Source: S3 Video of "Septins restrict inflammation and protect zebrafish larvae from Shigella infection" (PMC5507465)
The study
The authors inject the bacterium Shigella flexneri into the hindbrain ventricle, a fluid-filled brain cavity, of living zebrafish larvae, film the immune response, and test what septins (cytoskeletal proteins) do in infection and inflammation.

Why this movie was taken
It is part of the basic description of the infection model, before any septin depletion, in which low and high bacterial doses are compared. This is the high dose (at least 10,000 CFU). One lyz:dsRed larva, 3 days post fertilization, anaesthetised, no morpholino. Red (dsRed) marks neutrophils; green (GFP) marks S. flexneri M90T, the wild-type invasive strain. Other host cells, including macrophages, carry no label of their own. Single panel, confocal maximum projection of optical sections 2 µm apart. Stated interval 1 min 31 s; many frames in the file are repeats. The printed clock runs from 0 to about 19 h 45 min, and its zero is 20 min after injection. Scale bar 50 µm.

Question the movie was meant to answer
After a high dose of bacteria, how do the neutrophils and the bacteria behave over time, and what becomes of each?

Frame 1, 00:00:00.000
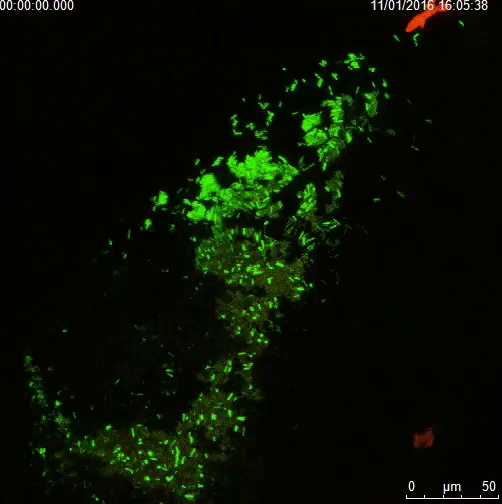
The hindbrain ventricle is a fluid-filled cavity lined by neuroepithelium and normally almost free of leukocytes, so bacteria placed there must be met by phagocytes recruited from surrounding tissue and blood. In other zebrafish work, macrophages usually engage Shigella early and neutrophils follow chemoattractant cues, engulfing bacteria and killing them with oxidants and granule proteases. Shigella can resist: its type III secretion system lets it enter cells, break out of the phagosome and kill macrophages. It has no flagella, so outside cells it drifts or settles. The high dose probes whether neutrophils can contain the bacteria before being overwhelmed by them.

Twenty minutes after injection, the bacteria far outnumber the neutrophils. Many GFP-positive rods are still individually resolved, spread along what is probably the ventricular space and its walls, while others are packed into dense masses. Some compact, rounded clusters could be bacteria already inside unlabelled macrophages, but extracellular aggregates would look the same. Recruitment has barely begun: only two lyz:dsRed neutrophils are in view, an elongated one, a shape suggesting migration, close to the outermost bacteria, and a dimmer, compact one well away from them. Neither contains obvious GFP signal, so this frame gives no evidence of neutrophil uptake yet.

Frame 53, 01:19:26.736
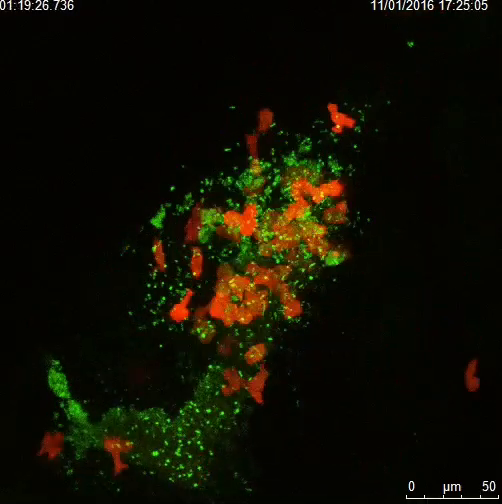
Neutrophils are now swarming on the bacteria. The first lies over the bacterial mass by about 6 minutes, several have entered by 24, and the build-up then speeds up until dozens crowd the densest part. This pace suggests that chemoattractants from bacteria and damaged tissue are being amplified by the neutrophils themselves; at zebrafish wounds, blocking LTB4 signalling reduces the later wave of recruitment (PMC8298094). Cells outside are stretched and lobed, as in crawling, whereas many inside are rounded and packed together.

From about 30 minutes, a few crawling neutrophils beyond the dense mass carry GFP-positive spots with them, which superposition would hardly explain, so phagocytosis has begun. Overlap then becomes widespread inside the mass, although there the projection can superimpose neighbours. The bright aggregates break up and dim as neutrophils fill them, consistent with uptake and killing. However, rods also give way to dots where few neutrophils have gone, so unlabelled macrophages or changes in the bacteria themselves may contribute. There, smooth GFP-bright bodies along one margin could be bacteria-laden host cells. Many bacteria remain, so containment is incomplete.

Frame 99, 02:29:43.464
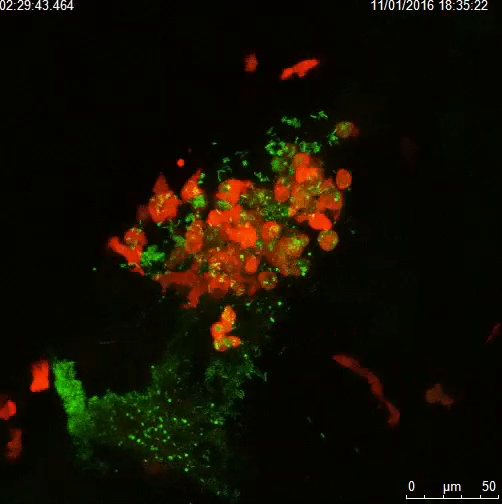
The neutrophils have moved from recruitment to containment, and some may already be paying for it. By about 1 h 45 min the separate groups have merged into one packed cluster, while stretched cells still roam outside, so recruitment probably continues. Scattered rods around the cluster become sparse and the GFP-positive area has fallen to about half its start, consistent with continued phagocytosis and killing.

Many neutrophils in the cluster are now smooth spheres with GFP spots and a diffuse GFP haze; in other zebrafish infections such haze marked neutrophils degrading Shigella (PMC3764221). One at the margin stays round and almost stationary for some 45 minutes, suggesting lost polarity from overloading or early death; a small round dsRed body nearby may be neutrophil debris.

Away from the swarm, the marginal GFP-bright body thickens and brightens, with a rough edge merging into a bacterial carpet. This now favours a growing bacterial layer over the infected host cells I suggested earlier. Neutrophils lie over the carpet briefly, as at about 1 h 22 min, 1 h 41 min and 2 h 11 min, but do not accumulate. The swarm's signals may dominate, or the overlying cells may be at another depth.

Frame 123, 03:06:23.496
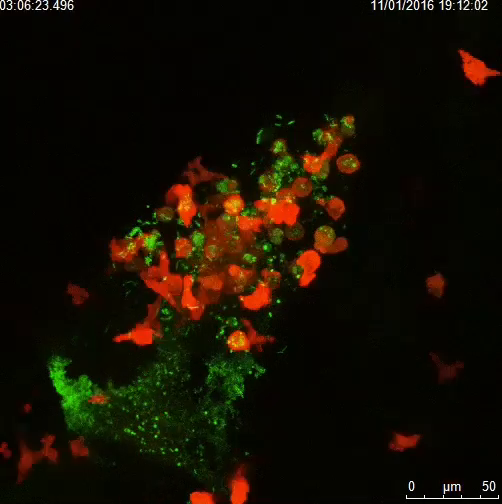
The swarm is now in a holding phase in which fresh and spent neutrophils coexist. Stretched, strongly dsRed-positive cells keep reaching its edges, especially the side facing the bacterial carpet, yet the cluster does not clearly grow and loosens in places. Arrival is therefore probably offset by departure, death or loss of dsRed.

More spherical cells now stand apart, GFP-speckled and often with weak dsRed. The rounded cell at the margin has hardly moved in another 37 minutes, which strengthens the case for paralysis or early death. The dimmest spheres could be neutrophils leaking dsRed through damaged membranes, or unlabelled macrophages carrying bacteria and engulfed neutrophil material. Rods persist around the cluster, so killing remains incomplete.

The marginal GFP-bright layer changes from a compact slab to a ragged, broader wedge, suggesting rearrangement or partial breakup rather than simple growth. Neutrophils still visit the carpet singly: one overlies the edge of this layer at about 2 h 57 min and one lies there again from about 3 h 03 min. The projection cannot prove contact, and no second swarm forms.

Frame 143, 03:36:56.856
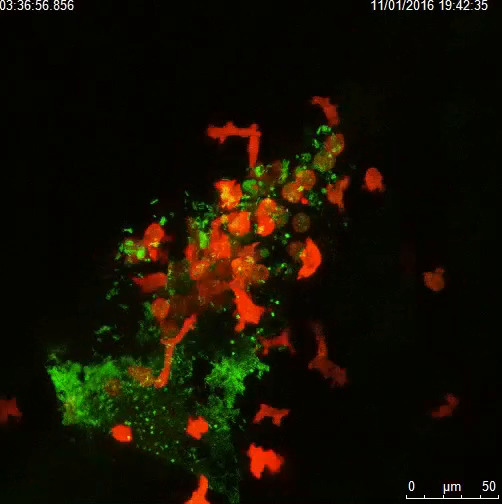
Neutrophils are beginning to stay on the bacterial carpet as well as in the original swarm. One cell at the edge of its bright marginal layer is round, dim and GFP-speckled by about 3 h 09 min, and a similar sphere is still there at the end; it may be the earlier visitor, now stalled. From about 3 h 28 min, more GFP-speckled, weakly dsRed-positive cells overlap the layer itself. By 3 h 37 min several more overlie other parts, and one long, bent cell bridges swarm and carpet. The projection cannot prove contact or uptake, and they remain too few to call a second swarm. The layer nevertheless broadens along its swarm-facing edge, so growth or redistribution of bacteria may be outpacing any removal.

In the main swarm, turnover continues: stretched cells come and go at the rim while dim, GFP-speckled spheres barely move, consistent with spent or dying neutrophils. One strongly dsRed-positive cell holds its place, its concave side facing a dim sphere; it could be clearing a dying neighbour or simply pressing against it. Free rods persist along the rim, so containment is still incomplete.

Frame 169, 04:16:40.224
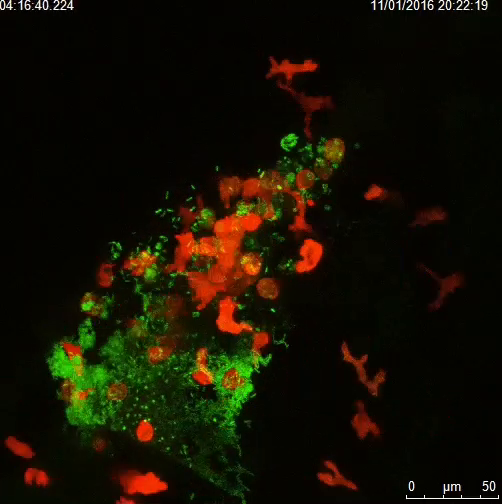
Neutrophils are now engaging the bacterial carpet repeatedly, but not clearing it. From about 3 h 52 min dsRed-positive cells reach its swarm-facing clump, several overlap it by 3 h 58 min, and others wedge into the opposite bright edge. One GFP-speckled cell is round within the clump by 4 h 10 min, suggesting it has taken up bacteria and stopped, although projection could superimpose them. The visits still do not become a second swarm.

Meanwhile GFP-positive material spreads from the carpet toward the swarm, partly filling the gap, and the bright clumps persist. Bacterial growth is therefore probably keeping pace with killing, though dispersal or unlabelled infected cells could contribute.

In the swarm, a GFP-speckled sphere stands nearly motionless from 3 h 52 min, like the earlier spent cells. The concave neutrophil also stays put, but its dim neighbour is now indistinct, leaving GFP specks: engulfment or lysis are both possible. At the far tip, a GFP-positive ring without obvious dsRed could outline bacteria in a macrophage or in a neutrophil that has lost its dsRed.

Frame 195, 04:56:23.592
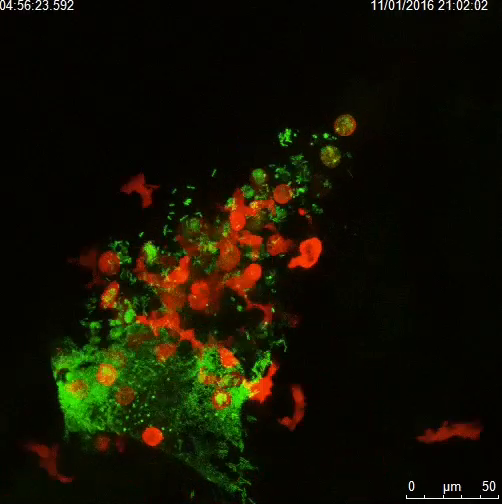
Neutrophils are shifting their effort from the original swarm to the bacterial carpet. The packed core loosens, and from about 4 h 35 min stretched, strongly dsRed-positive cells extend into the gap; by 4 h 41 min they line the carpet's edge, and a chain of them now bridges the two. Weaker signals from a spent core, or stronger ones from the carpet, could redirect them. Fewer roaming cells are in view now, but their number fluctuates, so a failing supply is unproven.

The carpet still holds. One of its bright clumps becomes more continuous, consistent with bacterial growth or rearrangement, while round, GFP-filled neutrophils remain within it, probably having engulfed bacteria without clearing it.

At the far tip, two GFP-speckled spheres only drift slowly, as spent cells would. The GFP-positive ring opens into an irregular clump of rods, so host-cell rupture or a dispersing aggregate is possible. The concave neutrophil stays anchored but briefly extends a protrusion, so it is alive rather than paralysed.

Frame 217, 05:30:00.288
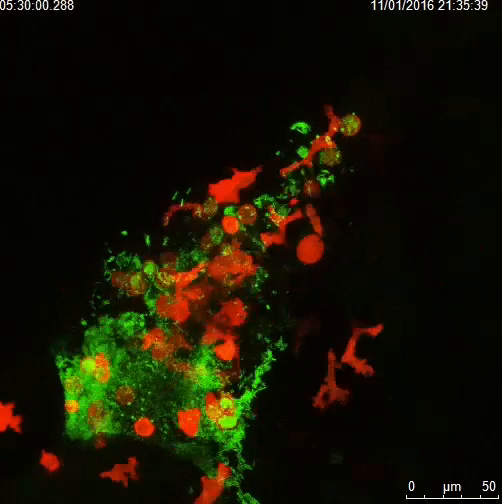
Neutrophils are loading up with bacteria at the carpet, but some of them are now stalling, and the bacteria have made good their early losses. The GFP-positive area, which had halved by about 2 h 50 min, is back near its starting level by the end of this interval, so growth is probably outrunning killing, although area is not a count of live bacteria.

Along the carpet's ragged margin, one GFP-filled cell with a dsRed rim is joined by a second by about 5 h 05 min. Both stay there and brighten, and another neutrophil presses against them. A rim around a bright core favours true uptake over chance overlap. The rising GFP could mean more engulfment or bacteria surviving inside. The carpet's opposite edge becomes mottled with GFP-speckled cells, yet GFP-positive lumps still fill the gap toward the swarm.

The concave neutrophil loses its hollow and becomes a smooth sphere between about 5 h 12 min and 5 h 24 min. It still holds dsRed, so it has probably lost polarity, perhaps in early death, without gross leakage.

Stretched neutrophils keep appearing, some reaching the far tip, which argues against a failing supply. The irregular clump there recompacts into a crescent, weakening my rupture idea.

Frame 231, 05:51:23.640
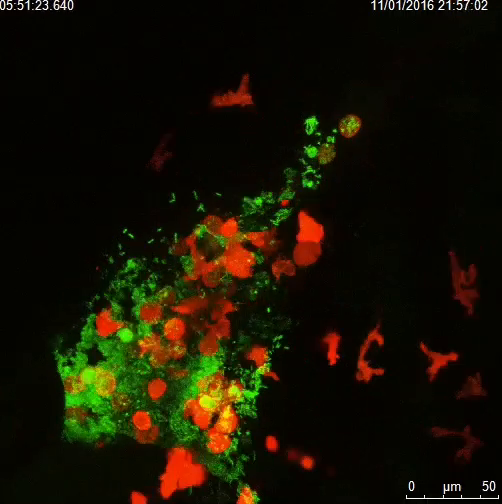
Neutrophils have now formed a second, smaller swarm on the carpet, which the earlier visits had not done. At its ragged margin, they join the two GFP-filled cells by about 5 h 36 min and build a tight, mostly rounded group. The bacterial band beside them breaks into fragments, consistent with uptake, although detachment could contribute. Strong GFP inside several cells leaves killing unproven.

Bacteria are gaining elsewhere: GFP-positive material fills more of the gap beside the old swarm, and free rods persist along its rim. In the main carpet, dark gaps open around a bright GFP-positive sphere with little dsRed, perhaps a heavily loaded, dying host cell.

The formerly concave neutrophil remains a large, smooth sphere, but its dsRed weakens, so death with slow leakage now looks likelier. Two neighbours press against it, possibly to clear it.

More stretched neutrophils gather outside, confirming continued supply. At the far tip, visitors leave by about 5 h 48 min without clearing the clumps.

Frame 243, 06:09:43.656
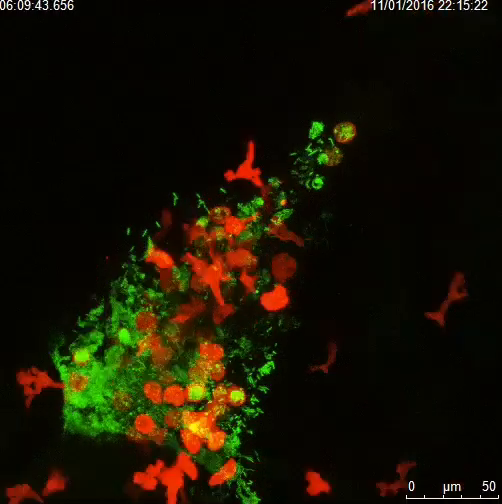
The second swarm is now clearing bacteria locally while the main carpet survives. Neutrophils spread over the bright clump beside the swarm, which largely gives way by about 6 h to round, GFP-speckled, dsRed-positive cells, consistent with phagocytosis, although some bacteria could simply be masked or displaced. Two GFP-filled neutrophils with dsRed rims stay round and nearly in place, so they are probably still overloaded or dying. Separate rods persist just outside the group, so containment leaks.

In the main carpet, a neutrophil with mixed dsRed and GFP signal disappears between about 5 h 57 min and 6 h 00 min. Lysis could return bacteria to the carpet, but the cell may have moved. A stretched neutrophil overlies the carpet at about 6 h 07 min, and by 6 h 10 min one probes its outer edge.

The formerly concave neutrophil dims further and its neighbours leave without engulfing it, which supports slow death but weakens my clearance idea. At the far tip, separate rods become more evident, suggesting dispersal or growth.

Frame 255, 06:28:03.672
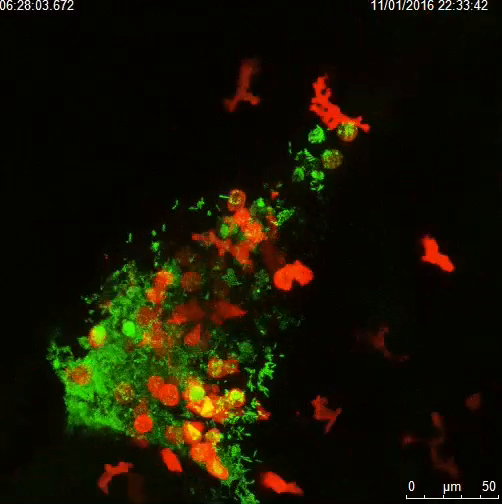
Neutrophils in the second swarm are taking on more bacteria without eliminating them. From about 6 h 16 min to 6 h 25 min, more cells beside the two GFP-filled ones become GFP-speckled or bright while retaining dsRed, consistent with continued phagocytosis, although overlap in projection adds to this. Bacteria thin out around the group, which separates into two clusters by 6 h 28 min. The two loaded cells stay put and bright, so killing inside them is probably slow or failing. Rods just outside persist almost unattended.

The original swarm keeps emptying: its core retains mostly dim cells, while a smaller active cluster remains toward the far tip. The formerly concave neutrophil fades and loses its outline as a strongly dsRed-positive neighbour stays against it, so clearance of a dying cell, which I had downgraded, is again plausible.

The main carpet survives, and its outer-edge visitor withdraws. Stretched neutrophils still patrol outside; one reaches a GFP-speckled sphere at the tip, without visible uptake.

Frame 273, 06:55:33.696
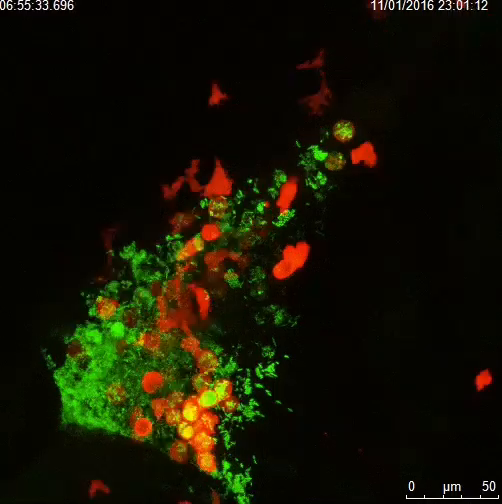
Neutrophils in the second swarm are consolidating into a largely immobile, bacteria-laden mass. Its two clusters rejoin from about 6 h 43 min and pack tightly by 6 h 55 min, most cells now round and GFP-speckled or GFP-filled while retaining dsRed. Uptake has therefore outlasted motility, and persistent GFP leaves killing doubtful. Bacterial clumps beside this group thicken, so they are probably still growing or gathering.

In the main carpet, a neutrophil with a bright GFP core loses most of its dsRed rim between about 6 h 28 min and 6 h 34 min, and the smooth core loosens into a lumpy GFP clump that persists. That fits a loaded neutrophil dying and leaking dsRed before its bacteria are cleared. A strongly dsRed-positive cell appears beside it at 6 h 34 min and moves on, so a departing overlap could contribute.

The formerly concave neutrophil is now indistinguishable, but its strongly dsRed-positive neighbour remains without visible uptake, so lysis is as plausible as clearance. At the far tip, successive stretched neutrophils visit and leave; both GFP-speckled spheres persist. Others gather along the old swarm's outer rim by 6 h 55 min, where free rods had been left almost unattended.

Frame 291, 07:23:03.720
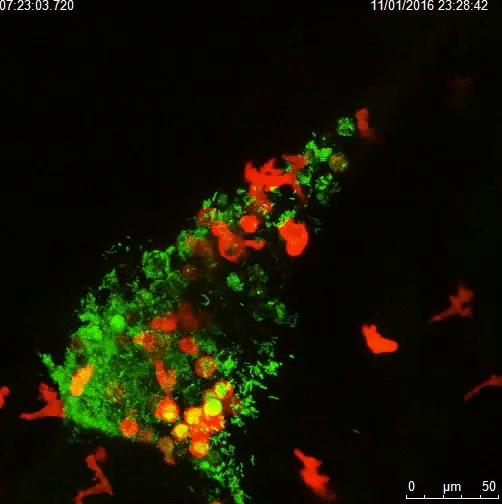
Spent neutrophils are losing membrane integrity, and they do so abruptly. At the far tip, one GFP-speckled sphere keeps a steady dsRed level until about 7 h 08 min and has almost none by 7 h 14 min, yet remains a rounded, cell-sized cluster of rods. So sudden a loss suggests a leaking cell whose remains still hold its bacteria, although their viability is unproven. Inside the carpet, a smooth dsRed sphere carrying little GFP dims and then vanishes between about 7 h 01 min and 7 h 04 min, so a heavy visible load is not required. By contrast, a round neutrophil at the carpet's edge, almost motionless since about 3 h 52 min, still holds its dsRed: arrest can precede leakage by hours.

The second swarm shrinks and separates slightly, through death or departure, while its GFP-filled cells stay bright and rods persist beside it. Along the old swarm's rim, bacteria outline a rounded, dsRed-negative, cell-sized space from about 7 h 08 min; they could line a dead neutrophil or occupy an unlabelled cell.

Supply continues: stretched neutrophils approach from several sides, one overlies the carpet by 7 h 23 min, and others gather near the tip. The visitors to the outer rim at 6 h 55 min soon moved on, leaving its rods uncleared.

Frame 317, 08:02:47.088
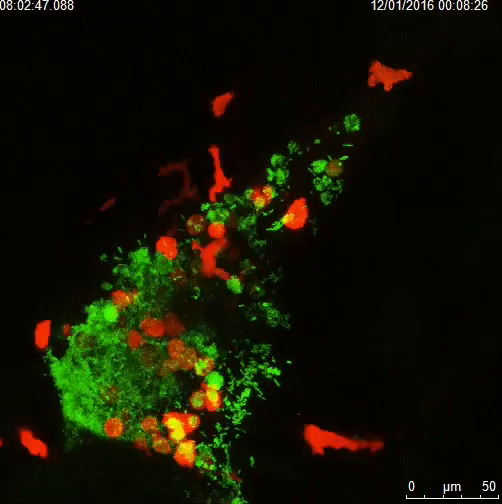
Neutrophils keep paying for uptake without gaining control. In the second swarm, which loosens into smaller groups and an arc, one smooth GFP-filled cell breaks into a ragged GFP clump with little dsRed between about 7 h 23 min and 7 h 26 min. By 7 h 50 min it is again a compact, dsRed-poor GFP body. That suggests a neutrophil losing its integrity while still holding bacteria, though neighbours overlap it at times. Rods persist beside it.

One strongly dsRed-positive cell at the old swarm's edge stays anchored while the rod clump beside it narrows into a strand overlapping it by 7 h 56 min, consistent with slow engulfment by a stationary but living cell. At the far tip, neutrophils cover the clumps from about 7 h 50 min but leave by 8 h 03 min; bacteria there are rearranged, not cleared.

The bacterial outline of the cell-sized space is visited, swells, then gives way to lumpy clumps joining the carpet, suggesting collapse or bacterial growth. Visits to the carpet are brief, including the mixed-signal cell gone by 7 h 29 min, and it remains dense. Roaming neutrophils keep appearing.

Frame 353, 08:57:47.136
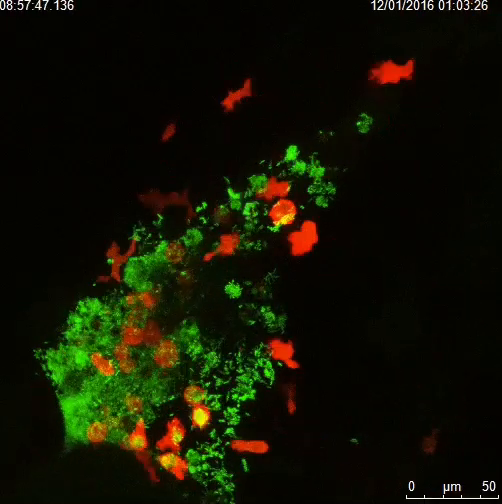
Neutrophils are being lost faster than they contain the bacteria: their dsRed-positive area is now about half of what it was near 6 h. In the second swarm, the GFP-filled body that had lost its dsRed keeps its outline until about 8 h 12 min. By 8 h 18 min it has spread into an irregular GFP-positive smear reaching the neighbouring rods, while a GFP-filled, strongly dsRed-positive neutrophil presses against it. Rupture and release of its contents fit best. The group dwindles to a few mostly GFP-filled cells as bacteria become denser alongside, probably by growth. Stretched, dsRed-positive cells still contact these survivors.

At the far tip, the remaining sphere dims slightly and then vanishes between about 8 h 27 min and 8 h 30 min. Unlike its neighbour it leaves no compact remnant, only sparse rods, so it probably lysed. Clumps persist there. One core sphere looks larger from about 8 h 39 min, consistent with swelling before death or overlapping cells.

The anchored cell rounds up and the strand beside it shortens to a GFP patch at its edge, supporting slow engulfment but now suggesting lost motility. Carpet visits stay transient: one neutrophil lingers by the GFP-bright body, which survives. Recruitment continues.

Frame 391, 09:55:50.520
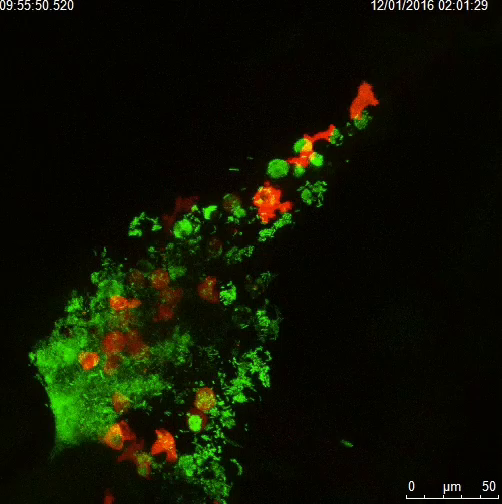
Bacteria at the far tip are increasingly held in cell-sized GFP-filled spheres, apparently beyond effective neutrophil control. Irregular rod clumps give way to several smooth, round bodies by about 9 h 47 min, with little or no dsRed. Bacteria packed inside unlabelled macrophages, or inside neutrophils that have lost dsRed, would fit; tight extracellular aggregates are less likely but possible. By 9 h 56 min a stretched neutrophil threads between these spheres and another touches the outermost clump, perhaps attempting clearance.

The anchored neutrophil becomes angular and then lobed, so it may have regained motility, unless a newcomer overlaps it. The rods beside it separate from it by about 9 h 28 min and persist, which weakens my slow-engulfment reading.

In the second swarm, another GFP-filled cell loses most of its dsRed by about 9 h 34 min but keeps its GFP, again suggesting phagocyte death before bacterial clearance. The upper carpet becomes patchier, while its outer edge and the rods beside the swarm survive. Roamers are scarcer at the end, though their number has fluctuated before.

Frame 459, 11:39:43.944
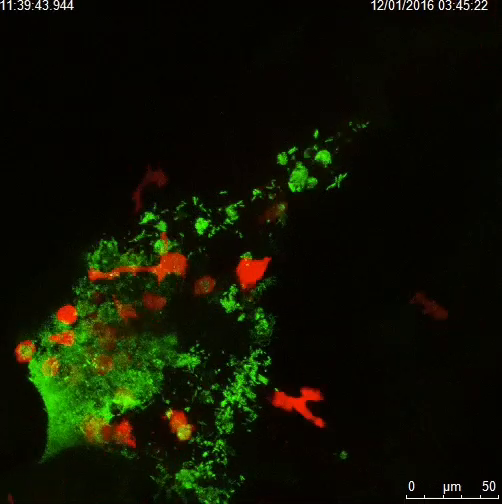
Bacteria at the far tip are escaping confinement, and phagocytes are failing to replace the neutrophils lost there. The smooth GFP-filled spheres become irregular from about 10 h 11 min, and separate rods surround them by 10 h 48 min, consistent with rupture of infected host cells, although loosening aggregates could look the same. The compact cluster left by the first spent neutrophil holds together until about 11 h; by 11 h 03 min a neutrophil covers it and loose rods surround them both, so uptake may have broken it open. The anchored neutrophil rounds up again, GFP-speckled, is a smooth sphere until 11 h 12 min, and is gone by 11 h 15 min, leaving only sparse rods. So sudden a loss of a long-stationary cell favours lysis over departure.

In the second swarm, the dsRed-poor, GFP-filled sphere gives way to an irregular clump by about 10 h 23 min, and its dsRed-positive neighbour vanishes between 10 h 44 min and 10 h 47 min, while the rods beside them persist.

Neutrophils now engage the carpet's outer edge: one round cell there has a GFP core inside a dsRed rim by 11 h 40 min, suggesting uptake. The carpet remains dense. New stretched neutrophils arrive throughout, so the earlier scarcity of roamers was temporary.

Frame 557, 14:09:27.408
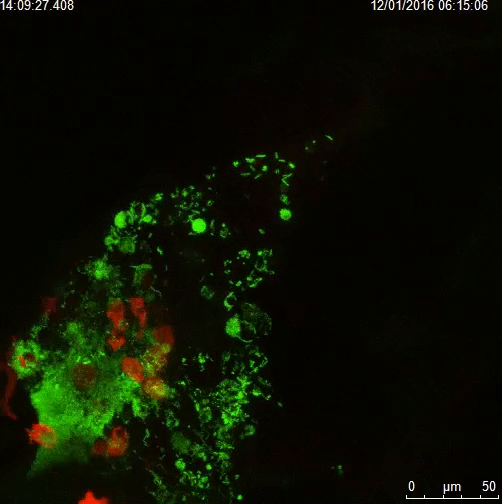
Phagocytes are failing while bacteria outlast them across much of the cavity. Between carpet and rods, a neutrophil with GFP inside a dsRed rim pales between about 13 h 08 min and 13 h 20 min as a separate GFP-bright, dsRed-free body moves onto it. That body then collapses to a faint ghost between 13 h 38 min and 13 h 45 min. A GFP-filled cell beside the upper carpet loses its dsRed rim and is gone by 13 h 45 min.

At the far tip, a neutrophil presses around a bright GFP sphere from about 12 h 04 min to 12 h 28 min without engulfing it; the sphere stays bright until 12 h 46 min and is a ghost by 12 h 50 min. Losing GFP within minutes fits rupture that releases soluble GFP, perhaps from bacteria already broken down inside, better than gradual digestion. Dim neutrophils visit soon after, but only rods and a small sphere remain later. The old swarm is almost empty of neutrophils, and bacteria there outline cell-sized spaces, perhaps infected or dead host cells.

The carpet's smooth outer edge turns ragged as neutrophils occupy it, so some removal is possible. Inside it, a dim dsRed sphere enlarges and fades, consistent with swelling before death. Newcomers still arrive, but fewer neutrophils now face the bacteria.

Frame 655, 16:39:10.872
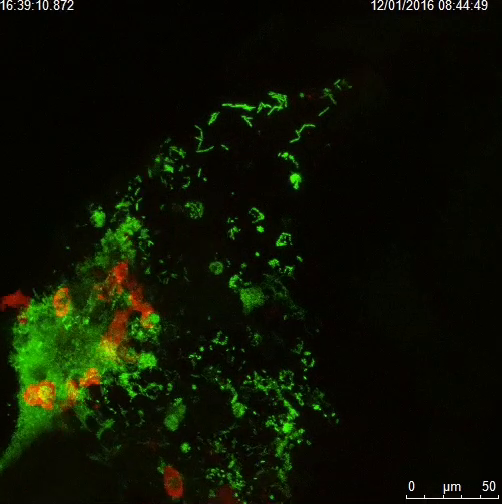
Bacteria break out of their last compact hosts and probably grow where neutrophils are absent. Near the upper margin, a smooth GFP-bright body turns into a ragged mass of rods between about 14 h 40 min and 14 h 46 min. A nearby GFP-filled sphere deforms from 14 h 49 min and by 14 h 55 min has given way to rods, so rupture of host cells with release of bacteria is likely. Another sphere persists.

At the far tip, separate short rods lengthen from about 15 h, and by 16 h 39 min they form strands up to tens of micrometres long. Chaining or filamentation, when cells elongate without separating, would fit; in other bacteria, stress can block division this way. End-to-end alignment is also possible.

Neutrophils now concentrate on the main carpet. Stretched cells patrol its flank at 14 h 58 min and 15 h 23 min; a rounded cell with GFP inside a dsRed rim is there by 15 h 47 min and stays, suggesting uptake and then arrest. Others line the swarm-facing edge with increasing GFP overlap, consistent with phagocytosis, yet the carpet remains dense. The dim sphere within it fades away by about 15 h 30 min, supporting its death. In the old swarm, bacteria still outline cell-sized spaces almost unattended.

